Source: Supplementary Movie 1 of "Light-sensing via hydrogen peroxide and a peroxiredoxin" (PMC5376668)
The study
The authors expose living budding yeast (Saccharomyces cerevisiae), which has no dedicated photoreceptor proteins, to blue light. They follow the transcription factor Msn2 in single cells and in populations, and test which molecules connect light to Msn2.

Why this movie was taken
It is part of the basic description of how Msn2 behaves under light, before mutants are compared. Cells express Msn2-GFP (green, shows where Msn2 is) and Nup49-mCherry (red, used to visualize the nucleus). The strain is presumably otherwise wild type; the caption does not say. Cells sit in a heated perfusion chamber (28 °C) and are filmed by epifluorescence microscopy. They are illuminated with blue light (450-490 nm, 115 µW, described as comparable to a sunny day); in this setup the light that excites GFP is also the stimulus. Single panel, red and green overlaid, a few cells. One picture every 30 s for 60 min (120 frames). No clock or scale bar is visible in the frames shown.

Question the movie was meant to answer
Where is Msn2 in each cell during blue-light illumination, and does its location change over time?

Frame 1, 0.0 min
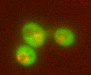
Msn2 is in the cytoplasm of all three yeast cells at the start, the resting arrangement expected of well-fed, unstressed cells. Msn2-GFP is spread through each cell body and does not concentrate in any nucleus. The clearest case is the lower cell, where the nucleoporin Nup49 outlines the nuclear envelope as a ring and the nucleoplasm inside holds less Msn2 than the surrounding cytoplasm. In the other two cells the envelope is out of focus, so I can only say that their nuclei are not enriched. The dim area in the largest cell, away from its nucleus, is probably the vacuole, which excludes Msn2.

From other work, protein kinase A phosphorylates Msn2 in growing cells, which blocks its import and favours its export. Stress lowers PKA activity or raises phosphatase activity, and Msn2 then enters the nucleus within minutes and switches on stress-response genes, often in pulses that differ between sister cells.

Yeast has no dedicated photoreceptor, so the experiment asks whether blue light alone can move this switch. The light that excites GFP is also the stimulus, so this frame is the closest available to a dark baseline, and each cell's nucleus-to-cytoplasm balance is the readout.

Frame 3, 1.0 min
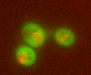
Msn2 remains cytoplasmic in all three cells after one minute of blue light, so no cell has yet moved into net nuclear import. The largest cell's nuclear envelope has come into better focus as a Nup49 arc around much of its nucleus. The Msn2 inside is roughly level with the cytoplasm beside it, which supports the earlier, more tentative reading for this cell. In the lower cell, Nup49 has gone from a ring to an off-centre patch, most likely because the nucleus turned or shifted relative to the focal plane, and Msn2 still does not collect there. Small dim areas in the same cell's cytoplasm are probably vacuole lobes.

Export and cytoplasmic retention therefore probably still outweigh import, as expected while PKA remains active. Light could already be changing the upstream chemistry without enough Msn2 having been dephosphorylated to shift its location, but this movie cannot show that step.

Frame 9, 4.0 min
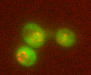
The isolated cell gives the first hint that its balance is tipping toward nuclear import, while the lower cell still keeps Msn2 out of its nucleus. In the isolated cell, Msn2 brightened in the nuclear region at about 2.5 min. At 3.0 min it filled the interior of a Nup49 ring more strongly than the surrounding cytoplasm, and by 4.0 min only a weaker central excess remained. This could be a small, brief import episode, with some Msn2 escaping PKA's hold before export caught up. A nucleus drifting through focus could contribute, so I treat it as tentative.

The lower cell is the firmer result: Nup49 again forms a sharp ring at 4.0 min, and Msn2 inside is clearly lower than in the cytoplasm. The largest cell's nucleus is level with its cytoplasm or barely above it. Under the same light, the cells may already differ, but none shows strong, sustained nuclear accumulation.

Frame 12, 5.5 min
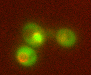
The largest cell has switched to strong net nuclear import, the first large Msn2 translocation here. Its nuclear Msn2 rose above the cytoplasm at 4.5 min, further at 5.0 min, then sharply by 5.5 min to more than twice the cytoplasmic level, filling the space bordered by Nup49. The cytoplasm dimmed as the nucleus filled, so existing Msn2 moved in. New synthesis would be too slow and would not drain the cytoplasm. Focus alone is also unlikely, since this envelope was already visible at 4.0 min with little excess inside. Probably PKA phosphorylation fell or phosphatase activity rose, so import outran export; neither is measured here.

The isolated cell fired a second brief burst: nuclear Msn2 reached about 1.8 times the cytoplasm at 4.5 min, faded by 5.0 min and was nearly gone by 5.5 min. Its cytoplasm dimmed slightly at the peak and rebrightened as the nucleus emptied, so a real exchange is more likely than a nucleus drifting through focus, although its envelope also blurred. The lower cell still excludes Msn2 from its nucleus. The same light therefore does not trigger the cells in unison, suggesting that each has its own threshold or timing.

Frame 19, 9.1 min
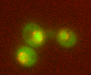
All three cells now hold Msn2 in their nuclei to some degree, but they reached this point at different times. The largest cell has kept Msn2 nuclear throughout. Its accumulation was strongest around 6 to 6.6 min, sagged at 7.6 min without emptying, and had almost recovered by 8.6 min. That suggests continued shuttling with a shifting import-export balance, although focus may add to the dip.

The isolated cell works in shorter bursts. A third one built from 6.1 to 7.1 min and collapsed within 30 s, with its cytoplasm brightening as the nucleus emptied. By 9.1 min Msn2 again fills the space bordered by Nup49 and the cytoplasm has dimmed. Its bursts so far peak 2 to 3 min apart, so its balance is switching faster than the largest cell's.

The lower cell excluded Msn2 until about 8.1 min and was nearer level at 8.6 min. At 9.1 min its nucleus is above the cytoplasm, a reversal that is only one frame old. Its exclusion was therefore probably a delay, not an inability to respond. Falling PKA activity crossing a cell-specific threshold would fit, but is not measured here.

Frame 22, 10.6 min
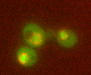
The lower and largest cells now move Msn2 in opposite directions under the same light. The lower cell's tentative reversal is confirmed as strong import: Msn2 rose inside its Nup49 ring at 9.6 min, became intense by 10.1 min and stayed so at 10.6 min, while its cytoplasm dimmed.

The largest cell shifted to net export. Its nuclear Msn2 fell mostly within the first 30 s and was only modestly above the cytoplasm by 10.1 to 10.6 min. The Nup49 outline stayed visible and the cytoplasm brightened somewhat, so defocus or bleaching alone is unlikely. Probably PKA regained ground in this cell and Msn2 was rephosphorylated and exported, which in other work depends on the exportin Msn5. The isolated cell kept its nuclear Msn2, with perhaps a slight gain.

A shared cue reaching cells with independent internal timing fits better than a single synchronous switch. Whether the largest cell will re-import, making this a true pulse, is still open.

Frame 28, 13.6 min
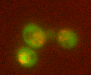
The cells are emptying their nuclei of Msn2 one after another while the light regime continues, so nuclear entry is reversible here and not a locked-in state. The isolated cell exported fastest: most of its nuclear excess was gone by 11.1 min, with a Nup49 arc still in view, and by 13.6 min its nucleus was level with or slightly below the cytoplasm. The largest cell drained more gradually and has lost its remaining excess, with no re-import yet. The lower cell held intense nuclear Msn2 until about 12.1 min, then declined, but it is still clearly enriched.

As the lower cell's nucleus dims, its cytoplasm brightens around a dim, probably vacuolar area. That favours export over bleaching or degradation as the main cause. Clear nuclear residence lasted roughly 2 min in the isolated cell and 4 to 5 min in the largest, so cells differ in duration as well as onset. Probably PKA activity recovers, or phosphatase activity falls, separately in each cell, through feedback or adaptation this movie cannot identify.

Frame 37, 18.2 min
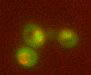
The largest and isolated cells have imported Msn2 a second time, so the largest cell's earlier episode was a true pulse and its system could fire again under continued light. In the largest cell, nuclear Msn2 rose moderately by 16.1 min, sagged at 17.1 min, then filled the Nup49-bordered nucleus strongly by 18.2 min as the cytoplasm dimmed. The isolated cell regained an excess at 15.1 min, held it weakly, and is clearly enriched again.

The lower cell did the reverse: it drained to near level by about 16 min, and its nucleus is now below a brighter cytoplasm inside a recognisable envelope. Its clear nuclear residence lasted roughly 5 to 6 min.

Re-entry shows that the first export did not end the response through permanent adaptation or loss of Msn2. Repeated switching suggests delayed negative feedback, probably on cAMP-PKA signalling, which models in other work link to Msn2 oscillation. The cells remain out of phase, so each probably runs this loop independently.

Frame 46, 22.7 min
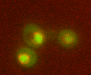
The lower cell has re-imported Msn2, so all three cells have now emptied their nuclei and refilled them at least once under continued light. Its nucleus stayed below the cytoplasm within a sharp Nup49 ring until 20.2 min, was about level or slightly above by 21.2 min, then filled strongly by 22.7 min. Its cytoplasm dimmed as the ring's interior brightened, so this is again redistribution.

The largest cell did not export this time. Its nuclear Msn2 stayed high and strengthened as its cytoplasm drained further, so this second residence already rivals its first. The isolated cell lost its excess between 19.2 and 20.2 min, with Nup49 still visible, and has regained only a modest one.

Strong import returned roughly 11 to 13 min after its first onset in both adjoining cells. That fits slow feedback, probably on PKA, resetting each cell's import-export balance, but two intervals cannot establish a regular period. Overlapping pulses here need not mean synchrony, since onsets still differ by minutes.

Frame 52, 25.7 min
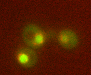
The lower cell has pushed import to its highest level so far, and now has the strongest nuclear accumulation of the three. Its nucleus brightened quickly until about 23.7 min, more slowly to 24.7 min, and then held to 25.7 min, while its cytoplasm lost roughly a third of its brightness. The plateau probably reflects a new import-export balance, not an exhausted pool: the nuclear region carries only about a third of the cell's signal, and the cytoplasm is still clearly lit. Display saturation at the peak could hide a further rise, and out-of-focus haze limits the estimate.

The largest cell wavered without emptying: its nuclear Msn2 sagged between 23.2 and 24.7 min and was back at its 22.2 min level by 25.7 min. Its cytoplasm did not brighten during the dip, so focus may contribute. Strong enrichment since 18.2 min means that this residence, at over 7 min, has outlasted its first, so pulse length varies within one cell as well as between cells.

The isolated cell lost its modest excess by about 24.2 min, with Nup49 still visible, and regained a weaker one by 25.7 min. Its brief, shallow episodes suggest that its PKA-phosphatase balance probably hovers near the import threshold.

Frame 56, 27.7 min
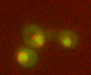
The lower cell has tipped back toward net export, while the isolated cell imports Msn2. The lower cell held its peak until about 26.2 min, then lost about a third of its nuclear signal inside a visible Nup49 arc, although it remains about twice as bright as its cytoplasm. The cytoplasm refilled as the nucleus dimmed, so much of the stored Msn2 is being returned rather than destroyed. In other work, prolonged nuclear residence can promote Msn2 degradation, but that alone would not brighten the cytoplasm.

The largest cell dipped at 27.7 min, yet its nucleus is still about twice as bright as its cytoplasm, which did not brighten. That is too small and too recent to call export, and focus may account for it.

The isolated cell's weak excess grew from 26.2 min into clear accumulation as its cytoplasm dimmed, reaching its highest nuclear level relative to cytoplasm so far even while its nucleus shifted position. Opposite movements in the lower and isolated cells under shared light argue against a common illumination or focus artefact, and fit PKA-phosphatase balances probably being reset separately in each cell.

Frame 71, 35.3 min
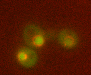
The isolated cell has just completed its strongest and longest nuclear residence, while the largest cell kept Msn2 nuclear and the lower cell fired again. In the isolated cell, nuclear Msn2 climbed to nearly three times the cytoplasm at about 29 to 30 min, then drained gradually, with a pause near 34 min. By 35.3 min only a small excess remains inside a sharp Nup49 ring, so defocus cannot explain the loss. Clear accumulation lasted about 8 min, so this cell is capable of more than shallow bursts.

The largest cell's residence is now about 17 min long. Its nuclear Msn2 recovered from the 27.7 min dip, sagged briefly near 31 min, and was strongest again at 32 to 33 min. It remains high inside a clear Nup49 ring while the cytoplasm stays faint, though bleaching may contribute to that faintness.

The lower cell rebounded briefly at 28.7 min, exported most of its excess by about 32 min, then re-imported to a sharp peak at 33.8 min without first emptying its nucleus. By 35.3 min Msn2 is leaving again, as the nucleus dims and the cytoplasm brightens.

Under the same light, the cells therefore hold Msn2 nuclear for very different lengths of time, probably reflecting how far each cell's PKA-phosphatase balance lies past the import threshold.

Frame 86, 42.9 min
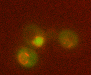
The largest cell has ended its long nuclear residence and started another pulse, so even about 17 min of nuclear Msn2 was not a permanent state. Its nuclear Msn2 fell sharply by 36.3 min and was only modestly above the cytoplasm by 37.8 min, inside a sharp Nup49 ring and with a slightly brighter cytoplasm, which indicates export. Import resumed by 39.3 min, was intense by 40.3 min and has held to 42.9 min while the cytoplasm dimmed further.

The lower cell was close to finishing export at 37.8 min, when Msn2 briefly flowed back in: its nucleus reached nearly twice the cytoplasm at 38.3 to 38.8 min as the cytoplasm dimmed, then emptied within a minute. A smaller excess followed around 41 to 42 min. By 42.9 min Msn2 is largely cytoplasmic. The gap in its Nup49 outline probably reflects uneven pore distribution or focus.

The isolated cell finished draining by about 38 min and shows no clear import since. Its response may be weakening, but bleaching and a blurred envelope limit that reading.

Msn2 thus still moves both ways after 40 min of light, probably as PKA activity falls and recovers separately in each cell.

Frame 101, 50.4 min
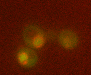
The two adjoining cells have traded places again: the lower cell has imported Msn2 while the largest has begun to export it. The lower cell kept Msn2 cytoplasmic until 45.4 min. Its nucleus was above the cytoplasm at 46.4 min, clearly enriched by 47.9 min and strong from 49.4 min, while its cytoplasm dimmed.

This is the lower cell's fourth strong import, and the onsets fall roughly 11 to 14 min apart. That fits slow delayed feedback, probably on cAMP-PKA, but the smaller returns near 29 and 39 min do not follow the spacing, so the rhythm is at best loose. The largest cell's very unequal residences show that it is not shared.

The largest cell held Msn2 for about 10 min, though not evenly: about a third of its nuclear signal was lost between 42.9 and 45.4 min and most of it was regained by 48.9 min. Its cytoplasm barely changed during that dip and its nucleus changed shape, so focus may contribute. Between 49.4 and 50.4 min it lost a third of its nuclear signal again, this time with the cytoplasm brightening slightly around the probable vacuole, which favours export.

The isolated cell stays near level apart from a slight, brief excess at about 49 min, so its light response remains weak or below threshold.

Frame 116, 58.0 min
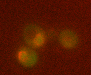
The lower cell has ended its fourth import pulse, mostly in one fast step. Its nuclear Msn2 dropped sharply between 50.4 and 51.4 min inside a visible Nup49 outline while the cytoplasm brightened, so export took over. A modest excess lingered to about 55.5 min, and the nucleus is now about level with the cytoplasm. Strong enrichment lasted about 3 min, much like its first and third pulses. The second, at 7 to 8 min, was the exception, so a cell that usually exports Msn2 quickly can also hold it far longer.

The largest cell did not complete its export. It regained some nuclear Msn2 by 51.4 min, held a moderate level to about 56 min, then declined to a weak excess. Its cytoplasm did not brighten and its envelope blurred, so bleaching and focus may add to that late fall.

The isolated cell stays near level, with only slight, brief excesses. PKA has probably regained ground in both adjoining cells, at different speeds. Accumulated bleaching makes it hard to tell a resting phase from a fading light response.

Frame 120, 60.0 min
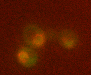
The isolated cell appears to be importing Msn2 again in the last minute, after more than 20 min without strong nuclear accumulation. Its Msn2 was still nearly even at 59.0 min, gathered slightly beside the Nup49 signal at 59.5 min, and formed a distinct focus there by 60.0 min as the rest of the cell dimmed. This points to redistribution, although the envelope is poorly resolved and the rise spans only two frames. If real, this cell's light response had not faded: its balance was probably resting below the import threshold.

The lower cell regained a modest nuclear excess around 59 to 59.5 min, which weakened by 60.0 min, so a new pulse is not established. The largest cell has declined but not emptied: inside a clearer Nup49 ring, its nucleus still holds weakly more Msn2 than the cytoplasm beside it.

Over the hour, Msn2 moved reversibly and repeatedly, with cell-specific timing. That fits separate feedback loops, probably through PKA, but without a dark control the movie alone cannot prove that light drives them.

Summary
Msn2 shuttles between cytoplasm and nucleus. In other work, PKA phosphorylation keeps it cytoplasmic, and lower PKA activity lets it enter the nucleus and switch on stress genes (PMC10139380). Here Msn2 was cytoplasmic in all three cells at 0 min. The isolated cell then showed brief bursts from about 2.5 min. Strong import began near 5.5 min in the largest cell and 9 to 10 min in the lower one. Nuclear filling dimmed the cytoplasm and emptying often brightened it, so existing Msn2 was moving.

The cells then diverged. The largest emptied by about 13 min, held Msn2 nuclear from about 18 to 36 min with several dips, imported again from 39 min and declined in steps after 49 min. The lower cell made four strong imports, starting near 9, 22, 33 and 46 min, with smaller returns between them. The isolated cell had short bursts, then its strongest residence from about 26 to 34 min, then stayed near level until a possible import at 60 min. Separate feedback loops, probably acting on PKA, would explain this independence. Models of the Ras/cAMP/PKA pathway can oscillate through such feedback (PMC3479052), but neither PKA nor phosphatase activity was measured here.

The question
The movie answers the location question clearly for the two adjoining cells, and partly for the isolated cell and the last minutes, where bleaching and focus limit the reading. Msn2 starts cytoplasmic (0 min), enters all three nuclei to different degrees (9.1 min), and later leaves and re-enters repeatedly. At 22.7 min it is strongly nuclear in the adjoining cells but only modestly in the isolated one. At 29.7 min it is nuclear in all three. At 42.9 min it is strongly nuclear in the largest cell alone. By 60 min the largest cell keeps only a weak excess. Three cells without a dark control cannot show that light causes these movements.

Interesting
1. The lower cell's strong imports start roughly 11 to 14 min apart, while the largest cell's residences vary from about 5 to 17 min and the isolated cell's early bursts peak only 2 to 3 min apart. Delayed feedback could set a different tempo in each cell. Confidence is moderate for the spacing and low for a true rhythm, since smaller returns fall between the strong imports. Tracking hundreds of cells with a PKA reporter, at several light doses, would test this.

2. Total Msn2-GFP signal falls by about two thirds to three quarters over the hour. The fall is gradual in all three cells, with no abrupt loss when a nucleus fills, so bleaching is the likelier cause. Msn2 degradation, which other work links to nuclear residence, could still contribute. Confidence in the fall is high; the cause is not established. Measuring Msn2 by immunoblot, and bleaching in fixed cells, would separate them.

3. None of the cells shows an obvious new bud in 60 min. Light stress or PKA inhibition might delay the cell cycle, but an hour is short, and a small or out-of-focus bud could be missed. Confidence is low. Comparing budding times in lit and dark fields by brightfield, with and without Msn2, would test it.

